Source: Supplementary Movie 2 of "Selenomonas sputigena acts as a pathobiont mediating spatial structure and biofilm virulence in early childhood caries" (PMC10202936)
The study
The authors look for bacteria linked to tooth decay in young children's dental plaque, then grow candidate species alone or with Streptococcus mutans, a known decay pathogen, and image the biofilms. One candidate is Selenomonas sputigena, an anaerobic bacterium with flagella.

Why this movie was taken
To follow S. sputigena cells live when grown together with S. mutans on a saliva-coated hydroxyapatite disc, a stand-in for tooth enamel, in medium with 1% sucrose. Red is S. sputigena; green is S. mutans (the live-imaging strain carries GFP). All bacteria were stained with SYTO82, and the methods describe subtracting the GFP channel to obtain the other species; whether that was done for this movie is not stated, so orange or yellow areas should be read with care. The grey signal is not explained. Single panel, confocal, 37 °C. The printed clock runs from 0 to 30 s; the methods give 2.6 s between images, but the file has 18 frames, so use the clock. Scale bar 10 µm. Biofilm age is not stated for this movie.

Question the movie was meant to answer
What do individual S. sputigena cells do over half a minute in co-culture, and does it depend on where they are in the field?

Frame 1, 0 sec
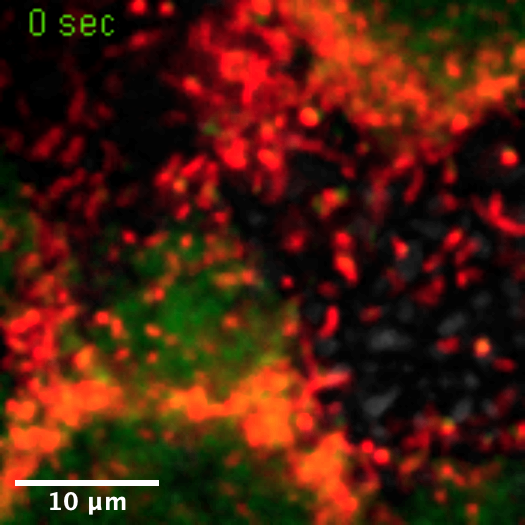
This is a two-species biofilm on a mimic of tooth enamel. From other work, Streptococcus mutans is a non-motile coccus whose glucosyltransferases turn sucrose into sticky, largely insoluble glucans, which glue its cells into microcolonies and help hold acid against the enamel. Selenomonas sputigena is a curved, anaerobic rod that swims with a tuft of flagella on its concave side. The movie asks whether its cells still swim in this company, and whether crowding or glucan near S. mutans restrains them.

At the start, S. mutans occupies several GFP-positive domains roughly 10 µm or more across, probably slices through microcolonies. S. sputigena is densest along their margins, where its signal merges into thick bands, with some spots over the domains themselves. Part of that overlap may be S. mutans, since SYTO82 stains both species. In the gaps between colonies, S. sputigena cells lie apart as short or curved rods about 1–3 µm long, pointing in many directions. The unexplained extra signal in the open area might come from the disc surface.

So the cells already sit in two settings, packed against colonies or loose between them. A single frame cannot show which are swimming; my guess is that the loose ones have more freedom to move.

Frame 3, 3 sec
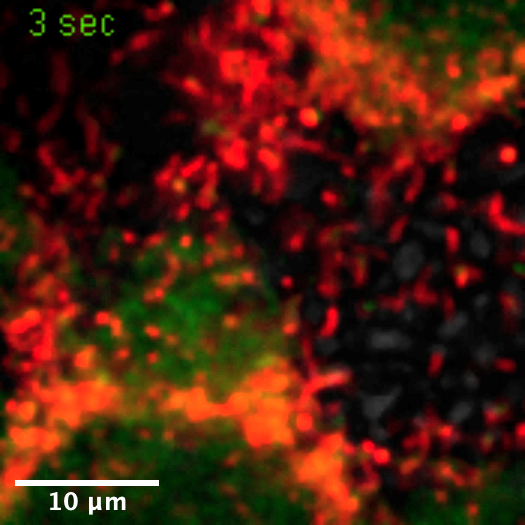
Loose S. sputigena cells are now changing place and direction within one to two seconds, while those packed against S. mutans stay put. In the open gap, one rod appears to swing from lying across to nearly upright and to shift by about a micrometre; other cells vanish or appear, as they would if they moved through the focal plane. Dimmer cells in the gap on the opposite side of the colony rearrange too.

Drift or bulk flow is unlikely, because neighbours share no direction and the unexplained patches stay fixed, as a surface would. Flagella probably drive this, although Brownian motion could explain the smaller turns, and cells cannot be matched securely between frames.

The marginal bands keep their outline, and so do the rods projecting from them, suggesting adhesion, crowding or glucan holds them. My earlier guess needs narrowing: some isolated rods in the gap also stay still, perhaps stuck to the disc.

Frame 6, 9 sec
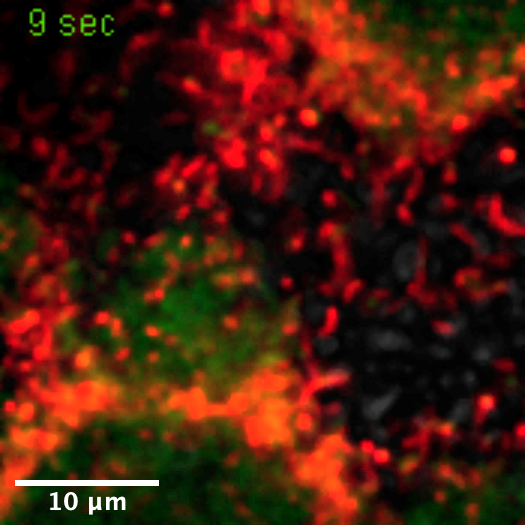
Loose *S. sputigena* cells keep turning and shifting, while those packed against *S. mutans* remain held. Over these 6 s, what is probably one rod in the open gap moves about 2–2.5 µm and turns from nearly upright to lying across, with larger steps later on. Close by, cells change outline or brightness as if tipping through the focal plane, and dim curved cells rearrange in the opposite gap.

A free micrometre-sized rod in water could diffuse about this far, so my earlier "flagella probably drive this" was too strong. Flagella remain plausible, perhaps slowed by glucan or surface contact, but fast swimmers could cross the gap between images about 2 s apart and be impossible to follow.

Stillness is more telling. The marginal bands, their projecting rods and several isolated cells keep their positions throughout. Unattached cells would jiggle even without flagella, so these are probably anchored or trapped. Freedom therefore depends on local attachment as well as distance from the colony.

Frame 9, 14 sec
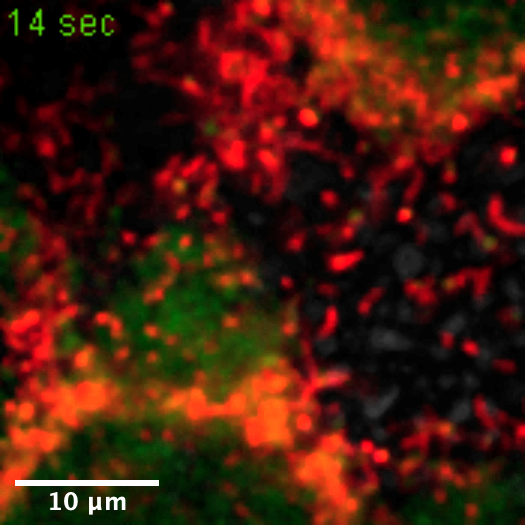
The system keeps its two states, and some loose *S. sputigena* cells now look partly restrained: they turn a lot but travel little. In the open gap, what is probably one rod stays upright to 12 s, hooked at one point, then lies nearly across by 14 s, its centre staying within about 1 µm. A neighbour swings back and forth and ends only about 1.5 µm away. A free rod in water would usually wander farther in 5 s, so these may be tethered to the disc or glucan, pivoting by flagella or Brownian motion; chance or a different cell entering focus could look the same.

Elsewhere in the gap one spot becomes two, too quickly for division; a second cell, or both ends of one curved cell, probably crossed the focal plane. Brief GFP-channel spots beside moving cells may be bleed-through captured at a slightly different moment, rather than *S. mutans* being carried.

The band cores, their projecting rods and a single rod beside the colony stay fixed, strengthening the case for anchoring. One band begins to loosen, though: at its outer fringe, facing the opposite gap and about 8 µm from the nearest *S. mutans* domain, cells that had barely changed until about 9 s rearrange from 10 to 14 s. Either some held cells came free there or loose ones arrived; single images cannot say which.

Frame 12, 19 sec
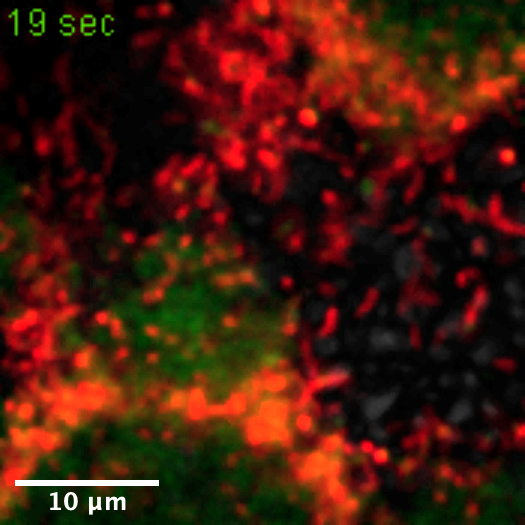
Some loose *S. sputigena* cells now look more clearly held at one spot while remaining free to rotate. In the open gap near the colony, what is probably one rod shortens from about 2 µm to a compact bright spot by 18 s, then is a tilted rod again at 19 s, its centre within about 1 µm throughout. This suggests it tipped end-on through the focal plane and back, strengthening the tethering idea. A pole or flagellar attachment to the disc or glucan is my guess; Brownian rocking or flagella could supply the movement, and a cell swap remains possible. A second, dimmer rod does pass close by, lying about 2 µm away at 18 s and nearly upright farther out at 19 s.

The first rod's neighbour, lying across at 14 s, blurs and gives way to a diffuse patch, probably by turning quickly or leaving focus. A curved cell farther out keeps the hooked shape and place it has had since the start, while cells beside and across it shift.

The bands' cores and projecting rods stay put, and the loosened outer fringe of one band keeps rearranging where it meets the opposite gap. Restraint therefore weakens at the part of the band farthest from *S. mutans*.

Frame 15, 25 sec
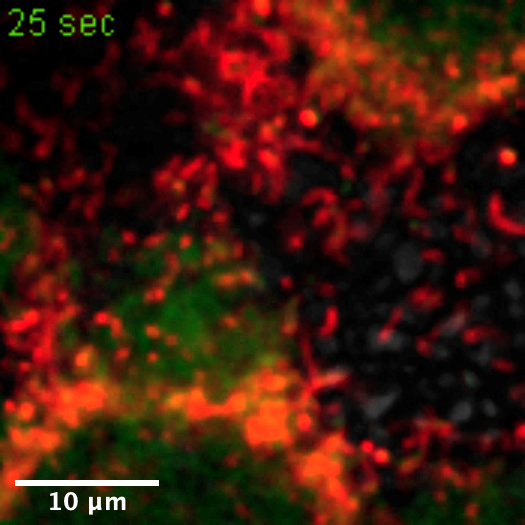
Loose *S. sputigena* cells keep trading places while individual ones stay held by one end, so restraint may be temporary. In the open gap, the rod I called tethered is gone from its spot by 21 s, and a rod of similar size stands about 2 µm away. It may have broken free and caught again, but a second rod was about as close at 19 s and had lain within 1 µm of the new spot at 18 s, so an exchange of cells is equally likely and release is not shown. From there one end stays nearly fixed to 25 s while the other swings, by about 1 µm in the last step, as if hinged to the disc or glucan. Diffusion could cover the shift and power the rocking, so neither proves flagellar work.

Nearby, a diffuse cell becomes a compact spot at 23 s and broadens again within about 1 µm, probably by turning end-on and back. Farther out, a long rod gives way to spots and then a rod lying across, too ambiguous to follow as one cell.

The hooked cell, the rod beside the colony and the band cores stay put among these movers, which again points to attachment differing cell by cell.

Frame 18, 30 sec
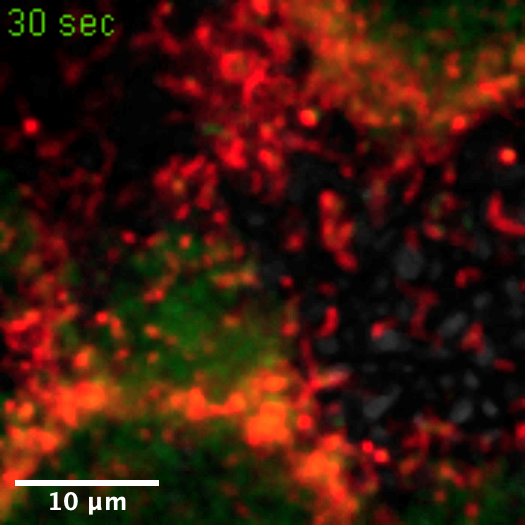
Loose *S. sputigena* cells keep turning with little net travel, and the two states hold to the end. The hinged rod in the open gap reverses its tilt by 27 s and foreshortens to a bright end with a faint tail by 30 s, its centre staying within about 1 µm. If it is one cell, it has been held here for about 9 s, wherever it came from, which favours attachment over free diffusion. Its neighbour also changes shape nearly in place.

A few micrometres from a packed band, a clump rearranges: one cell is end-on at 28 s, then several line up as an elongated group. In the opposite gap a compact bright cell is present at 27 s, gives way to a different outline at 28 s and is back at nearly the same spot at 30 s, as a cell would be that tips end-on and back while staying in place; two cells taking turns in focus could look the same. The loosened fringe of the band facing that gap also goes on rearranging.

The band cores, the rod beside the colony and two curved cells in the open gap remain fixed. Packing against *S. mutans* goes with stillness, but attachment also matters cell by cell. Active swimming remains unproven without a flagella-less comparison, and trapping itself was not captured.

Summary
In this two-species biofilm, *S. sputigena* cells exist in two mechanical states beside GFP-positive *S. mutans* colonies. From 0 to 30 s, cells packed into bands along the colony margins, the rods projecting from them and the spots over the colonies keep their places. Adhesion, crowding or glucan probably holds them; from other work, *S. mutans* makes sticky glucan from sucrose (PMC13101519). Over the same 30 s, many loose cells in the gaps turn, shift or cross the focal plane between images. Neighbours share no direction, so bulk flow is unlikely. What is probably one rod pivots within about 1 µm from 12 to 19 s; by 21 s a rod, the same or another, stands about 2 µm away and turns nearly in place to 30 s. Some isolated cells never move, and one band's outer fringe, nearly still at first, rearranges from about 10 s to the end. Flagella could drive the motion, but so could diffusion. No division or colony growth is seen, as expected in half a minute.

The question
Yes for location, partly for behaviour. Within 2 µm of an *S. mutans* domain, only about 2% of stained spots change between successive images, against about two-thirds beyond 8 µm. Crowding is not the whole reason: sparse cells also change more with distance, whereas densely packed cells stay still even 5–8 µm away. The authors' caption reports the same trend from cell tracking. In their movie of *S. sputigena* alone, about 84% of spots change per image, against 15% here. Position is still not the whole rule, because a long curved cell and a hooked cell far out in the gap stay fixed throughout. The movie does not show whether motion is flagellar, what holds the still cells or how they became trapped. Images about 2 s apart in one plane prevent secure tracking, and overlapping stains blur identity: some still spots over the colonies may be *S. mutans*.

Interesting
Still and moving cells lie within a few micrometres of each other in the open gap (0–30 s). Attachment may vary cell by cell, through patchy glucan, adhesin differences or cell death. I am confident of the mixture, not the cause. Glucan labelling, a viability stain and an *S. mutans* glucosyltransferase mutant would separate these.

Some loose cells turn much more than they travel (12–30 s). Cells in the single-species movie also turn repeatedly in place, and its caption calls this tumbling while attached, so tethering by a pole or flagellum need not require *S. mutans*. Confidence is moderate for tethering and low for release and re-sticking, because cells could be swapping. Fast imaging with labelled flagella, compared with flagella-less and killed cells, would test it.

*S. sputigena* signal concentrates at colony margins, with only scattered, fixed spots over *S. mutans* domains. Colonies may exclude it from their interiors while their edges capture it. The pattern is clear in this plane, but poor stain penetration or SYTO82 overlap could contribute. Species-specific probes in z-stacks, and adding *S. sputigena* to preformed colonies, would help.

